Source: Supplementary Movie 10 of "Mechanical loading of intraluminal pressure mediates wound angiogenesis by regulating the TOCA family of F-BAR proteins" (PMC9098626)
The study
The authors injure blood vessels in living zebrafish, film the repair, and test how blood flow and mechanical forces act on the vessels. In larvae, they cut single intersegmental vessels of the trunk by laser and follow injected particles.

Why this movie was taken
It appears to be the uninjured comparison for the particle tracking in cut vessels; its own full caption was not available, so this is inferred from the text. An anaesthetised Tg(fli1a:Myr-EGFP) larva, about 3 days old, was injected with PEG-coated fluorescent microspheres, about 0.5 µm across. Green is membrane-tagged EGFP in endothelial cells; magenta is microspheres. Left: merge; right: microspheres only, same field. The wide horizontal vessel is probably the dorsal aorta and the oblique branch an arterial intersegmental vessel, but neither is labelled. Confocal imaging; the clock (h:min:s.ms) runs from 0 to 59.14 s. The methods give about 75 frames per min for such imaging. Scale bar probably 10 µm.

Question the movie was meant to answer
Where are the microspheres within these vessels over the minute, and how do they move?

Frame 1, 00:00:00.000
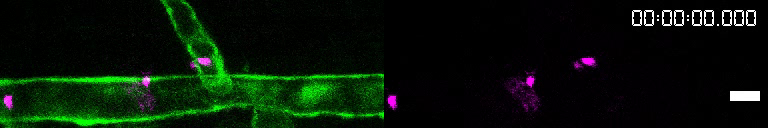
The vessels here are tubes of thin endothelial cells, outlined by membrane EGFP. The wide one, probably the dorsal aorta, opens near an oblique branch, probably an arterial intersegmental vessel. In zebrafish larvae of this age, the heartbeat normally drives pulsatile blood tailward along the aorta and dorsally into such branches. This flow loads the endothelium with shear along its surface and pressure across its wall. The microspheres act as passive tracers, testing whether an uncut branch carries particles through or holds them.

Both vessels look intact and lumenised, with paired walls around a dark interior and no break visible. Microsphere signal lies within the aorta, beside its dorsal wall and at the base of the branch, so tracer has reached both vessels. The bright spots are several micrometres across, far larger than one 0.5 µm bead, suggesting clumps, blur or motion during the scan. The dim, grainy patch beside the aortic spot could be out-of-focus or moving beads, or beads held by a cell; one frame cannot separate these.

Flow is not yet demonstrated. At about 0.8 s per frame, beads in fast aortic flow should probably cross this short segment between frames, so a spot that persists in place would suggest adhesion or uptake.

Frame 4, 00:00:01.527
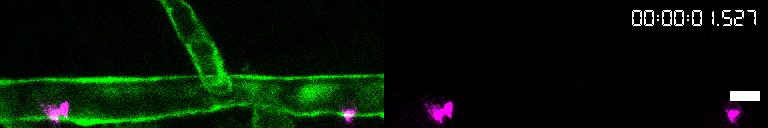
Blood is moving through both vessels, and it carries the microspheres along rather than leaving them on the endothelium. All the tracer seen at the start has gone from its original place, including the clump at the branch base, the spot on the dorsal wall of the aorta and the dim patch beside it. New clusters now lie along the ventral aortic wall. This weakens the earlier idea that a cell was holding the beads in the dim patch.

The branch lost its beads within 0.85 s and stays empty here. If they went dorsally out of view, they covered roughly 20 µm, or at least 25 µm/s; return to the aorta or a loss of focus is also possible. Aortic spots cannot be matched reliably between frames, so direction is unresolved. Their ragged shapes probably include motion during the scan. The ventral clusters could be near-wall flow or brief contact. The endothelial walls have not changed, as expected for an intact vessel over 1.5 s.

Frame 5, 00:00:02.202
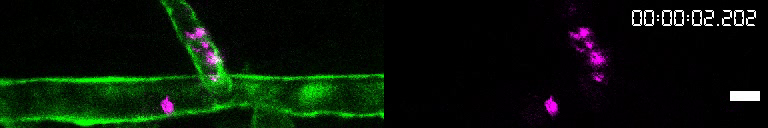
The uncut branch is refilled with tracer, so its lumen is open and blood keeps delivering particles to it in separate batches. Empty 0.67 s earlier, it now holds a train of microsphere clusters stretching about 17 µm from near its base. If these came from the aorta, the leading ones moved at roughly 25 µm/s or more, but a still image cannot exclude entry from the dorsal end. The gaps between clusters may be red cells that nearly fill this narrow lumen and push beads into the plasma between them, though one bead caught repeatedly during the scan could look similar.

In the aorta, both ventral clusters have left their places, so any contact with the endothelium was brief. A single cluster now lies in the lumen near the branch mouth; it may be one of the earlier ones or a new arrival, so aortic direction stays unresolved. The endothelial walls hold their shape.

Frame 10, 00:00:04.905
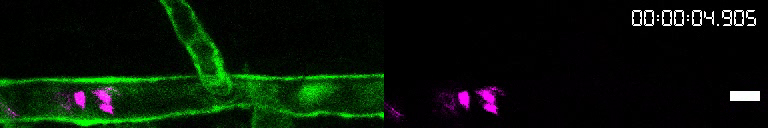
The flow clears tracer from the branch as readily as it delivers it. The whole train leaves within 0.68 s and the branch is empty again now. If its rear cluster left dorsally, it travelled about 29 µm, or at least 40 µm/s, raising the earlier lower bound; return to the aorta is not excluded. Membrane lines appearing to cross the branch lie where the train ran, so they are probably endothelial borders in the wall, not a septum blocking the lumen.

Aortic delivery is also intermittent: beads appear beyond the branch mouth, the segment is clear at 3.553 s, a dim patch follows, and new clusters now fill the lumen before the branch. Beads were probably sparse and cross between frames, so direction remains unresolved. The steady endothelial outline argues against focus drift as the cause of the losses. No bead has stayed on the endothelium, arguing against lasting adhesion or uptake so far.

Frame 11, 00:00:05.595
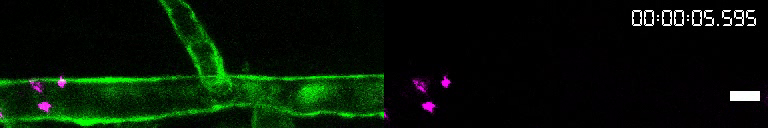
The aorta keeps exchanging its tracer while the uncut branch receives none. Within 0.69 s the broad microsphere clusters nearest the branch mouth have left their places. Three smaller ones now lie farther from it, one beside the dorsal wall and the others deeper in the lumen, with a trace at the far upstream edge. If these were the same beads, they would have shifted roughly 6 to 20 µm away from the branch. The branch's slant suggests that the head lies on that side, so this would run against normal tailward aortic flow. In other larvae of this age, aortic red cells reach peak speeds of roughly 1.3 to 3.1 mm/s (PMC9251365), so a bead should usually cross this segment well between scans. Fresh beads arriving from upstream are therefore much the likelier explanation, though brief backflow between heartbeats cannot be excluded.

The compactness of the clusters says little about their speed, because blur alone can spread a small bead over several micrometres. The bead beside the dorsal wall may be in slow near-wall plasma or briefly touching endothelium. In contrast, the EGFP patch beyond the branch stays put, so it is probably endothelial membrane seen face-on.

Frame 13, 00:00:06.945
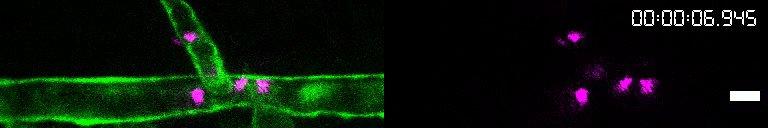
Blood now carries tracer both into the uncut branch and along the aorta beyond it. The three upstream clusters leave their places, and by 6.269 s microspheres lie at the branch mouth and just before it. By 6.945 s they lie beyond the mouth in the aorta and about 18 µm up the branch, with a dim patch near its base. Tracer in both outlets within one scan is what a dividing arterial stream would produce.

The order of the scans does not prove direction. In other larvae of this age, red cells peak at roughly 0.8 to 1.2 mm/s in arterial intersegmental vessels (PMC9251365), fast enough to cross the visible branch in less than a tenth of a second. The beads in one scan are therefore probably not those in the next, and tailward and dorsal flow rests mainly on known anatomy. If the branch cluster did come from the mouth, 27 µm/s is only a loose minimum.

A compact cluster remains just before the mouth, about 4 µm further on, more likely a replacement than one slow bead. The bead beside the dorsal wall has gone, so any endothelial contact there was brief.

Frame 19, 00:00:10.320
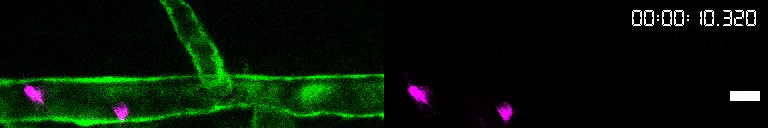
The uncut branch receives another batch of tracer and clears it quickly, so perfusion continues through an open lumen. By 7.621 s its earlier cluster is gone, two clusters lie in the upstream aorta and a dim patch lies at the junction. At 8.296 s microspheres sit about 18 µm up the branch, with a trace at its dorsal end, and both vessels are clear at 8.969 s. Clearing dorsally within that scan needs only about 20 µm/s, so the true speed could be far higher, and the junction patch need not be the bead that later appears in the branch.

One cluster at 8.296 s lies just ventral to the aortic wall, probably in a neighbouring vessel such as the cardinal vein. Leakage is less likely, since it vanishes by the next scan and no break is visible beside it.

A junction bead at 9.644 s seems to pause only because that image is repeated. By 10.320 s it has left, and two clusters occupy the upstream aorta, probably fresh arrivals. No microsphere stays on the endothelium.

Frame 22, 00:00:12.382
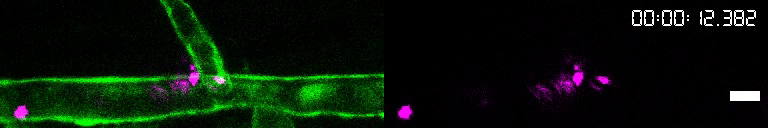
The intact endothelium still supports through-flow: the aorta clears successive batches of microspheres, and tracer gathers again at the branch entrance. By 11.003 s beads lie beyond the mouth near the ventral wall, with a dim patch upstream. Tailward travel would allow this order but is not shown by it, because beads moving at known arterial speeds would cross the segment between scans. Pairing them cannot give a speed.

A faint trace reaches the branch's dorsal end at 11.686 s, although the branch was empty one scan earlier. If it came from the aorta, it covered about 30 µm at 45 µm/s or more; entry from the dorsal end remains possible. By 12.382 s, microspheres form a broken trail slanting toward the branch base, with one cluster inside it, probably plasma being drawn into the mouth. Some signal touches the outer edge of the branch's base, more likely blur or lumen outside the focal plane than leakage, as the wall looks unbroken.

Far upstream, tracer lies dorsally and then ventrally; fresh arrivals explain this better than one bead crossing the lumen.

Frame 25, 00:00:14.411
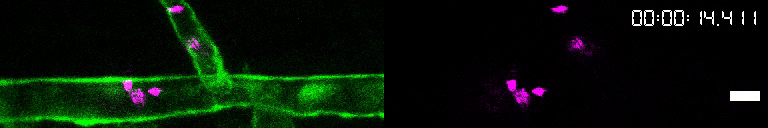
The junction supplies both outlets again, with some tracer past the mouth and some in the uncut branch. By 13.056 s, microspheres lie just beyond the mouth in the aorta, and a dim patch sits near the branch's dorsal end. The branch then empties, and two clusters lie beneath its mouth at 13.735 s. By 14.411 s they are gone and two clusters occupy the branch. Entry of the mouth clusters into the branch would produce this, but so would replacement by beads that crossed the aorta between scans. The matching numbers therefore do not identify the beads or give their speed.

Three clusters now fill the upstream aorta, which at 13.735 s held tracer only at its far upstream edge. Arrival from that edge needs only 60 to 80 µm/s, well within known arterial flow, and is likelier than backflow from the junction, though not proven. Signal outside the branch base vanished within one scan, further weakening leakage, and no bead lodges on the endothelium.

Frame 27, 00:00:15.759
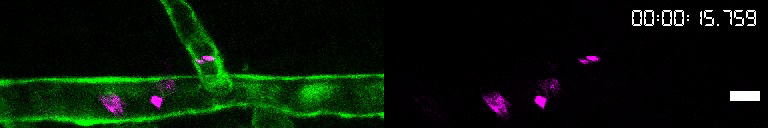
The uncut branch holds microspheres in three successive scans instead of emptying between batches, so its supply of beads is temporarily denser. This need not mean that more blood flows through it. By 15.085 s all three upstream aortic clusters have left, and tracer appears at the branch base and partway up its lumen, as expected if blood entered from the aorta.

One cluster in the branch lies only about 3 µm from the place of a cluster in the previous scan. A slow or paused bead could do this, but replacement is likelier at known arterial speeds, and it has gone by 15.759 s. Then only a compact pair remains, in the lower branch, probably a fresh arrival rather than the base patch creeping upward.

The aorta clears a bead beside its far upstream dorsal wall and gains three new clusters before the mouth, so that bead did not lodge. None appears beyond the mouth, though fast beads could pass unseen. The endothelial walls keep their shape.

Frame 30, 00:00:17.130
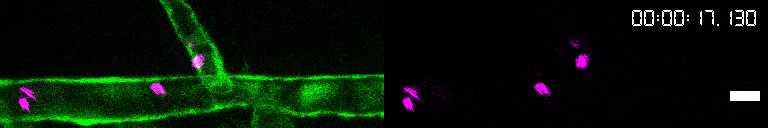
The aorta and the uncut branch keep sharing the blood, and tracer that had been visible only upstream of the mouth now also appears past it. By 16.442 s microspheres lie well beyond the mouth in the aorta, at the branch base and against the upstream dorsal aortic wall. They may come from the earlier aortic group or from beads that arrived unseen, so they do not show how speed varies between the middle of the lumen and the wall.

By 17.130 s the branch holds a cluster beside its wall and a fainter trace more dorsally. The cluster sits close to where the earlier pair was, but that site was empty in between, so no bead stuck there. The pair probably left dorsally, which needs 36 µm/s or more. The bead at the dorsal aortic wall has also gone, so its contact was brief, and fresh clusters fill the far upstream aorta. Beads thus pass close to the endothelium of both vessels without lodging.

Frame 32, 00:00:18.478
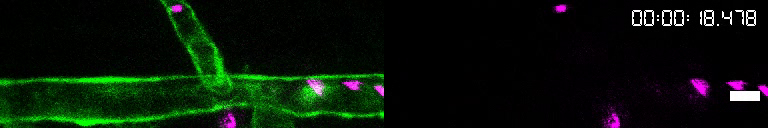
The aorta flushes its tracer out faster than any earlier interval required. By 17.804 s all aortic microspheres are gone. If the far upstream pair left tailward, it covered about 120 µm at roughly 180 µm/s or more, though loss from the focal plane is possible. By 18.478 s three clusters lie beyond the mouth; entry from upstream would need roughly 160 to 190 µm/s, consistent with that bound. Their nearly even row could also be one bead imaged repeatedly.

The branch holds only a dim patch at its dorsal end at 17.804 s and a compact cluster there at 18.478 s. A bead may have paused, or another replaced it; adhesion cannot yet be judged. Nothing here shows that blood moves more slowly in the branch than in the aorta.

Microspheres again appear ventral to the aortic wall. Their recurrence where no break is visible favours a neighbouring vessel, probably the cardinal vein, over leakage.

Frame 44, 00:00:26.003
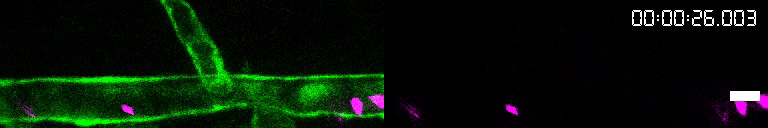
The uncut branch handles its tracer as a conduit, passing one more group of beads and then showing none from 22.627 s onward. The bead at its dorsal end has left by 19.154 s, so that pause was not lasting adhesion. Microspheres then appear in three successive scans: low in the branch and at the mouth at 20.584 s, in the upper branch and at the mouth at 21.265 s, and twice within the branch at 21.952 s. The sequence would suit dorsal travel, but replacement between scans is as likely, so no speed follows. Emptiness afterwards probably means that no beads arrived, not that blood stopped.

Meanwhile the aorta keeps delivering beads to and beyond the mouth, some near the ventral wall, and none stays put.

Ventral to the aorta, tracer still lies near its earlier place at 19.154 s, vanishes, and reappears there at 21.952 s. This would suit a neighbouring vessel with slower flow. Beyond the mouth, the aortic outline opens into an EGFP-labelled patch, perhaps a connecting or crossing vessel. Passage through it is unproven.

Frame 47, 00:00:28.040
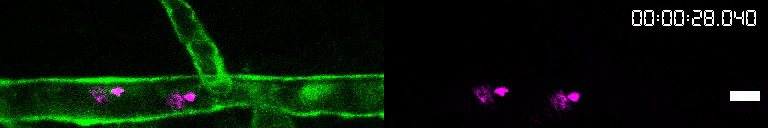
The aorta keeps flushing and refilling while the uncut branch stays free of visible beads. The microspheres far beyond the mouth and those near the upstream ventral wall have left by 26.686 s, so neither group lodged. Tracer then appears about 25 µm past the mouth, at the mouth at 27.363 s, and upstream at 28.040 s. Read as one group, this would be retreat against the expected tailward flow, but successive fresh batches explain it better; intermittent backflow is not excluded. With the upstream aorta clear at 26.686 s, beads arriving at the mouth from that side needed at least about 100 µm/s.

The mouth clusters probably continued tailward, at 80 µm/s or more. Leaving through the branch would need roughly 55 µm/s, which known arterial flow easily allows, so neither route is excluded. Reaching the mouth therefore need not mean entering the branch, and the branch may carry beads that no scan catches.

The two upstream pairs look alike, each a compact cluster with a dimmer patch, so they could be the same beads scanned twice rather than two groups.

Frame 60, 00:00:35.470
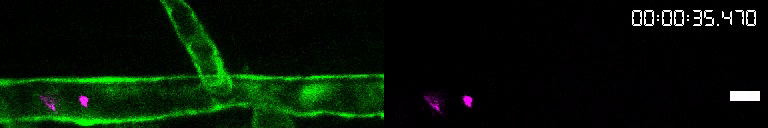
The uncut branch resumes carrying tracer after its empty spell, supporting the earlier view that emptiness meant a lack of beads, not stopped blood. A faint haze near its dorsal end at 28.714 s is followed by a scan with no distinct bead in either vessel. By 30.061 s two microsphere clusters lie partway up its lumen and the aorta is clear. If they entered through the upstream aorta after that empty scan, they covered about 85 µm, needing 125 µm/s or more on average. They have gone one scan later, and at 31.421 s another cluster lies lower in the branch, more likely a fresh arrival than reversed flow. The branch is empty again from 32.096 s to the end of this interval.

The aorta also keeps sending beads past the mouth, one patch appearing well beyond it at 28.714 s. At its upstream edge, slanted stripes at 31.421 s probably record one bead moving during the scan.

Upstream clusters occupy nearly the same dorsal site at 31.421 and 33.444 s, but the site is empty in the two scans between them, so these are separate visits. Nothing lodged on the endothelium.

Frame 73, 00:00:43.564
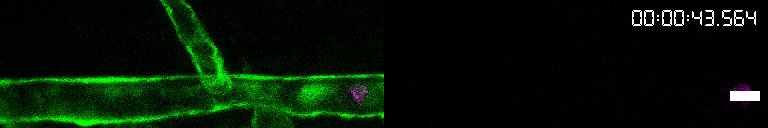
The uncut branch keeps receiving tracer while the aorta carries microspheres past the junction. Two clusters lie in the lower branch at 36.144 s, with others at and just beyond its mouth. The branch then clears, holds one cluster in its lower part at 39.520 s, clears again and holds two at 42.890 s. Beads also occupy its base at 38.166 and 40.868 s. Each batch above the base has left by the next scan, so the lumen stays open and no bead lodges there.

The aorta exchanges its beads just as quickly. At 36.818 s they lie against the upstream dorsal wall, near the ventral wall and at the mouth, and at 39.520 s three lie beyond the mouth while the branch also holds tracer. This again shows both outlets supplied within one scan. At 40.194 s new upstream clusters appear, one straddling the ventral aortic wall, where blur or a neighbouring vessel remains likelier than leakage; all have gone 0.67 s later.

Tracer lies just past the mouth at 42.216 s and far beyond it at 43.564 s. Separate batches explain this better than one slow bead. The endothelial walls hold their shape.

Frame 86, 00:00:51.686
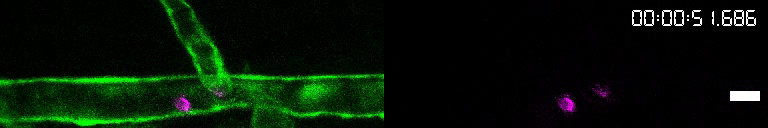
The uncut branch carries several batches of tracer, separated by scans without any, as expected when sparse beads pass through an open lumen. At 44.238 s one microsphere cluster lies in the lower branch above a large group at the mouth; at 44.924 s two lie higher in the branch. The branch is empty at 45.600 s, yet one cluster lies at its dorsal end at 46.274 s. That cluster is therefore probably a fresh arrival rather than a slow survivor of the pair. No distinct bead appears in the branch from 46.948 s until 50.330 s, when a batch fills its lower part and base. It is gone from the lumen above the base by 51.010 s, needing roughly 30 µm/s or more if it left dorsally.

The aortic streaks at 44.924 s share one slant. This would suit tailward travel if the scan ran top to bottom, but slant alone does not prove motion. One streak straddles the ventral patch beyond the mouth, but entry there is not seen. The beads touching the ventral endothelium leave. The dim base signal at 51.686 s appears after a scan without tracer there, so it is probably a new arrival. At 51.010 s five clusters lie along the aorta, which may be several beads or fewer imaged repeatedly.

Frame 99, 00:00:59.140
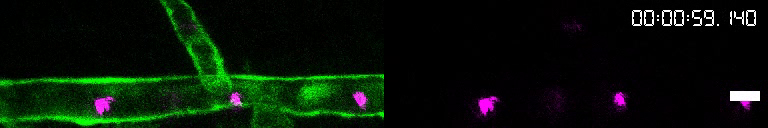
The uncut branch and the aorta are still exchanging tracer as the movie ends, so through-flow lasts the whole minute. The dim signal at the branch base has left by 52.360 s, when a cluster lies about 13 µm further up. A cluster lies within about 3 µm of that place at 53.034 s, a brief pause or a replacement, and it has gone by 53.708 s. Tracer is then at the base only; faint signal returns to the lower branch at 55.748 s, two clusters lie in the upper branch at 56.422 s, and one lies at the base at 57.096 s. Recurrence at the base fits its place at the entrance and does not show that plasma slows there.

At 57.770 s five clusters line the aorta. At 58.456 s three occupy its upstream part, one almost where a cluster lay before; 0.68 s later tracer lies at the mouth beside the ventral wall, far beyond it, and faintly near the branch's dorsal end. Tailward travel from upstream would need at least 90 µm/s to reach the far site. The remaining upstream cluster sits close to an earlier one but more ventrally, so slow drift or replacement is possible.

No lasting lodging is seen, and the endothelial walls hold their shape. Single-bead paths remain unproven at this frame rate.

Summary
The uncut vessels work as an open delivery system: the aorta (probable identity) carries blood past a junction, and some enters the oblique branch, probably an arterial intersegmental vessel. Heartbeat-driven flow is known from other work, but pulses are not resolved here. Microspheres present at 0 s leave their places within one scan. The branch is empty at 0.85 s, refilled at 2.202 s and cleared soon after. It then receives tracer repeatedly to the end, including at 14.4–15.8, 30.1, 36.1, 39.5, 42.9, 44.9, 50.3 and 56.4 s. Distinct beads lie in it in about three in ten scans, and in the aorta in more than four in five. The endothelial walls, outlined by membrane EGFP, show no visible remodelling or break at the branch. No bead lodges: no site holds tracer in three successive scans. In the paper's injured-vessel comparison (Movie 8), by contrast, a bead in the cut branch's aortic stump stays within a few micrometres for most of the minute. The intact vessel therefore lets particles pass rather than collecting them.

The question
The movie answers this partly. Location is clear: microspheres lie mainly within the aortic lumen, sometimes near its walls, and intermittently along the branch (0, 15.759 and 59.140 s). A few appear ventral to the aorta. Turnover is also clear, because clusters leave and new ones appear (0, 5.595 and 28.040 s).

Direction and speed are not resolved. Bead positions in one scan predict those in the next no better than chance, so pairings give no speeds. Clearance gives only minimums, about 40 µm/s in the branch (4.9 s) and 180 µm/s in the aorta (17.8 s), if beads left along the vessel. Other larvae of this age show peak red-cell speeds near 0.8–1.2 mm/s in arterial intersegmental vessels and 1.3–3.1 mm/s in the aorta (PMC9251365). At such speeds beads cross this field between scans about 0.68 s apart; anaesthetic may slow them. Tailward aortic and dorsal branch flow is therefore expected from anatomy, and brief reversals remain possible.

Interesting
1. Bead supply to the branch is uneven. Its longest stretch without distinct beads runs from 22.6 to 29.4 s, while the aorta still carries tracer. Random arrival of sparse beads would often produce a gap this long, so no change in flow is needed. Confidence in the gap is high, in chance as its cause moderate. Counting beads and labelled red cells at several hundred frames per second would show whether they divide unequally at the mouth.

2. The aorta looks narrower opposite the branch mouth, about 9 µm against 13 µm upstream. This could raise local wall shear, or reflect an oblique optical section. Confidence is moderate in the appearance, low in real narrowing. Three-dimensional imaging with fast velocity mapping would decide.

3. The ventral aortic outline opens into an EGFP-labelled patch beyond the mouth, and tracer occasionally appears ventral to the aorta, once in two successive scans (18.5 and 19.2 s). These may reflect a connecting or crossing vessel and a neighbouring vein. Confidence is low, and leakage is unproven. A z-stack, arterial and venous reporters, and a large fluorescent dextran would distinguish these.

